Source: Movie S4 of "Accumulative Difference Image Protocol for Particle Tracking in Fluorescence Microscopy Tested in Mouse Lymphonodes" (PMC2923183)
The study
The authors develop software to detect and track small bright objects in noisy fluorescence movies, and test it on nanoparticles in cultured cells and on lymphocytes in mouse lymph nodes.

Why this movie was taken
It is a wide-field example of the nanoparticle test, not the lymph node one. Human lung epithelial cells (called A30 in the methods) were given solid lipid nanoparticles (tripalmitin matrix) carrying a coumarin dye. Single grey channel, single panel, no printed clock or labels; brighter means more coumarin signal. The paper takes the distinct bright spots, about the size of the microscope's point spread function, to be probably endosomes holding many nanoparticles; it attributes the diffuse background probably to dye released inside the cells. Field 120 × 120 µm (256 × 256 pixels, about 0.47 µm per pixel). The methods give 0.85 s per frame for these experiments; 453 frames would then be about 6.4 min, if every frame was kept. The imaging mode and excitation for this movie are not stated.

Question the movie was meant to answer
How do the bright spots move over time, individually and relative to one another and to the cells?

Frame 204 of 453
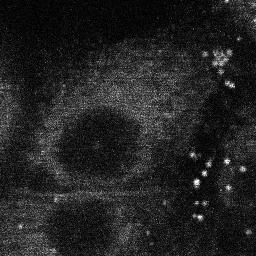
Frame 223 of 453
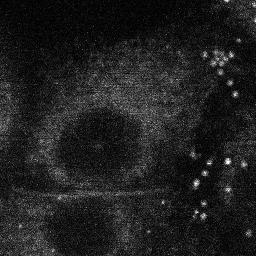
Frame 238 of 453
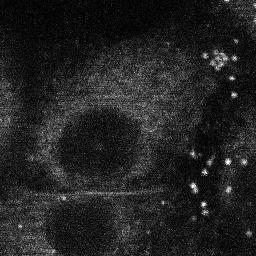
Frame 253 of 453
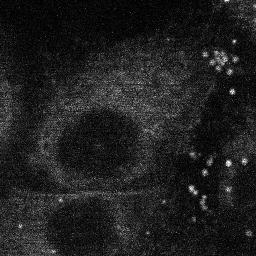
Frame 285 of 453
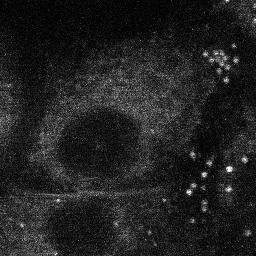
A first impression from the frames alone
Possible capture zone: separate arrivals slow or stop in one small region. In the frames, two vesicles here hold their places from start to end. The right-hand member of the former bright pair climbs up to them by about frame 204 and then hardly moves for the rest of the movie. The faint former chain member climbs to just below it and lingers at about frames 310-348. The early traveller halts beside the same vesicles at about frames 387-401, then climbs on. A few µm lower, vesicles of similar brightness keep shuttling. Arrest may therefore depend on place as well as on the individual vesicle. Endosomes can be held by ER contacts, actin or microtubule junctions in other cells; which of these acts here, if any, is a guess. Only three arrivals are seen, and two leave again.

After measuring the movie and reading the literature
Vesicle "capture zone" is one ordinary pause
In one recording of lung cells carrying dye-loaded particles, one of three supposed arrivals really does climb and park about 5 µm from two stationary vesicles; the other two do not stop there, and similar pauses are seen elsewhere in the field.

The bright spots are probably endosomes full of dye-carrying lipid nanoparticles. The first reader proposed that a small region beside the dark gap captures them: two never move, and three later arrivals slow or stop. Nothing here labels a filament, motor or membrane contact, so any cause is untested. I tracked the spots through all 453 frames, after finding negligible drift and no repeated frames.

Of the three arrivals, one holds up. Two vesicles do stay put throughout. A third, loosely confined about 5 µm lower for the first 180 frames, climbs in some 25 frames and remains near its new position to the end. It dips and returns once, never comes closer than about 4.2 µm to the nearer stationary vesicle, and does not move with it.

The other two do not stop. The traveller runs 6.4 µm in eight frames, at about 0.9 µm/s, and ends beside the region. It then continues at 0.12-0.17 µm/s, close to its 0.13 µm/s before the run, so the end of a run looked like a halt in still frames. The faint vesicle rises, turns slowly 3.8 µm below the parked one and goes back down.

Is the place special? Running and then pausing is common: 42 events in 23 of 35 tracks. Pauses of different vesicles are no closer together than random points on their own paths (p=0.79; 0.68 and 0.58 by other rules), and those in the zone all belong to one vesicle. A time-shift test of slowing there gives p=0.075 from that vesicle alone.

Some measurements lean the other way. The parked vesicle has the longest dwell of 49 pauses, at least 261 frames, although five others elsewhere last 224-254. The two residents are the stillest of 27 long tracks, and zone mobility is in the lowest 4% of comparison circles. With one arrest, a capture site stays possible but unsupported.

The other movies cannot decide: two enlarge the upper group of this recording, and the third covers the same cell but ends just above the zone. The paper follows upper-group vesicles and mentions only possible interactions with the cell matrix or other particles; its GIF numbers the lower group without analysing it.

Run-and-pause motion is established, and stalling at particular places has been shown with labelled actin and many events. The likeliest reading is one long but ordinary pause.

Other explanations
(a) Local capture site (ER contact, actin patch, filament crossing): about 10%. For: the two stillest of 27 tracks plus the longest of 49 pauses lie within about 10 µm; zone mobility low; a faint spot turns back nearby. Against: 1 of 3 arrivals truly arrests; the traveller leaves at its usual slow pace; pauses not clustered; p=0.075. No marker, so untested.
(b) Tethering or motor state of the individual vesicle, not place: about 5% as a separate account, and compatible with the best explanation. For: tracks 29 and 30 stay put far from the zone; track 39 was already loosely confined before climbing. Not separable from (a) with one vesicle.
(c) Mechanical linkage to residents: about 2%. Against: separation above 4.1 µm, uncorrelated displacements.
(d) Artefact (drift, repeated frames, mis-linking): about 3% for the parked vesicle. Against: drift under 0.25 µm and a clean kymograph. A swap remains possible for track 22 at 373-384 and the faint spot at 236-250.
(e) Slowing at the top row of the upper group, elsewhere in the field: ratio 0.16, pointwise p=0.001, family-wise p=0.285; not established.

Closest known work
Nearest: PMC6669925 (opened by keyword): lysosomes and motor-driven peroxisomes stall at actin patches in dendrites, tested against shifted masks and with drugs. Same: place-dependent stalling is the claim. Differs: many events, labelled actin, neurons; here one event, no label.
PMC9035719 (opened by keyword): lateral mobility of endocytic vesicles differs between perinuclear and peripheral regions and depends on microtubules. Differs: 14 cells and cell-scale regions.
PMC12937800 (opened by keyword): vesicles alternate short runs and longer pauses; this pattern accounts for the present case.
PMC8316374 (abstract only): SNX19 tethers endolysosomes to ER and lowers motility.
PMC3908945 (abstract only): lysosome motion is both diffusive and active.
Left as new: nothing beyond one long pause of a nanoparticle-loaded vesicle.

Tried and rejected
Drift and repeated frames: none of note. Halt of the traveller: rejected by speed. Pause clustering at three thresholds: p=0.79, 0.68, 0.58. Zone mobility against 142 circles: lowest 4%, from one track; circular-shift p=0.075. Coupling of tracks 39 and 17: none. Search for slow places elsewhere: best family-wise p=0.285. Pause duration: goes partly against me, as track 39 is the longest of 49, but five others last 224-254 frames. Not run: a formal power test; few vesicles cross the same place, so moderate place effects could be missed. Linking is imperfect where spots overlap.

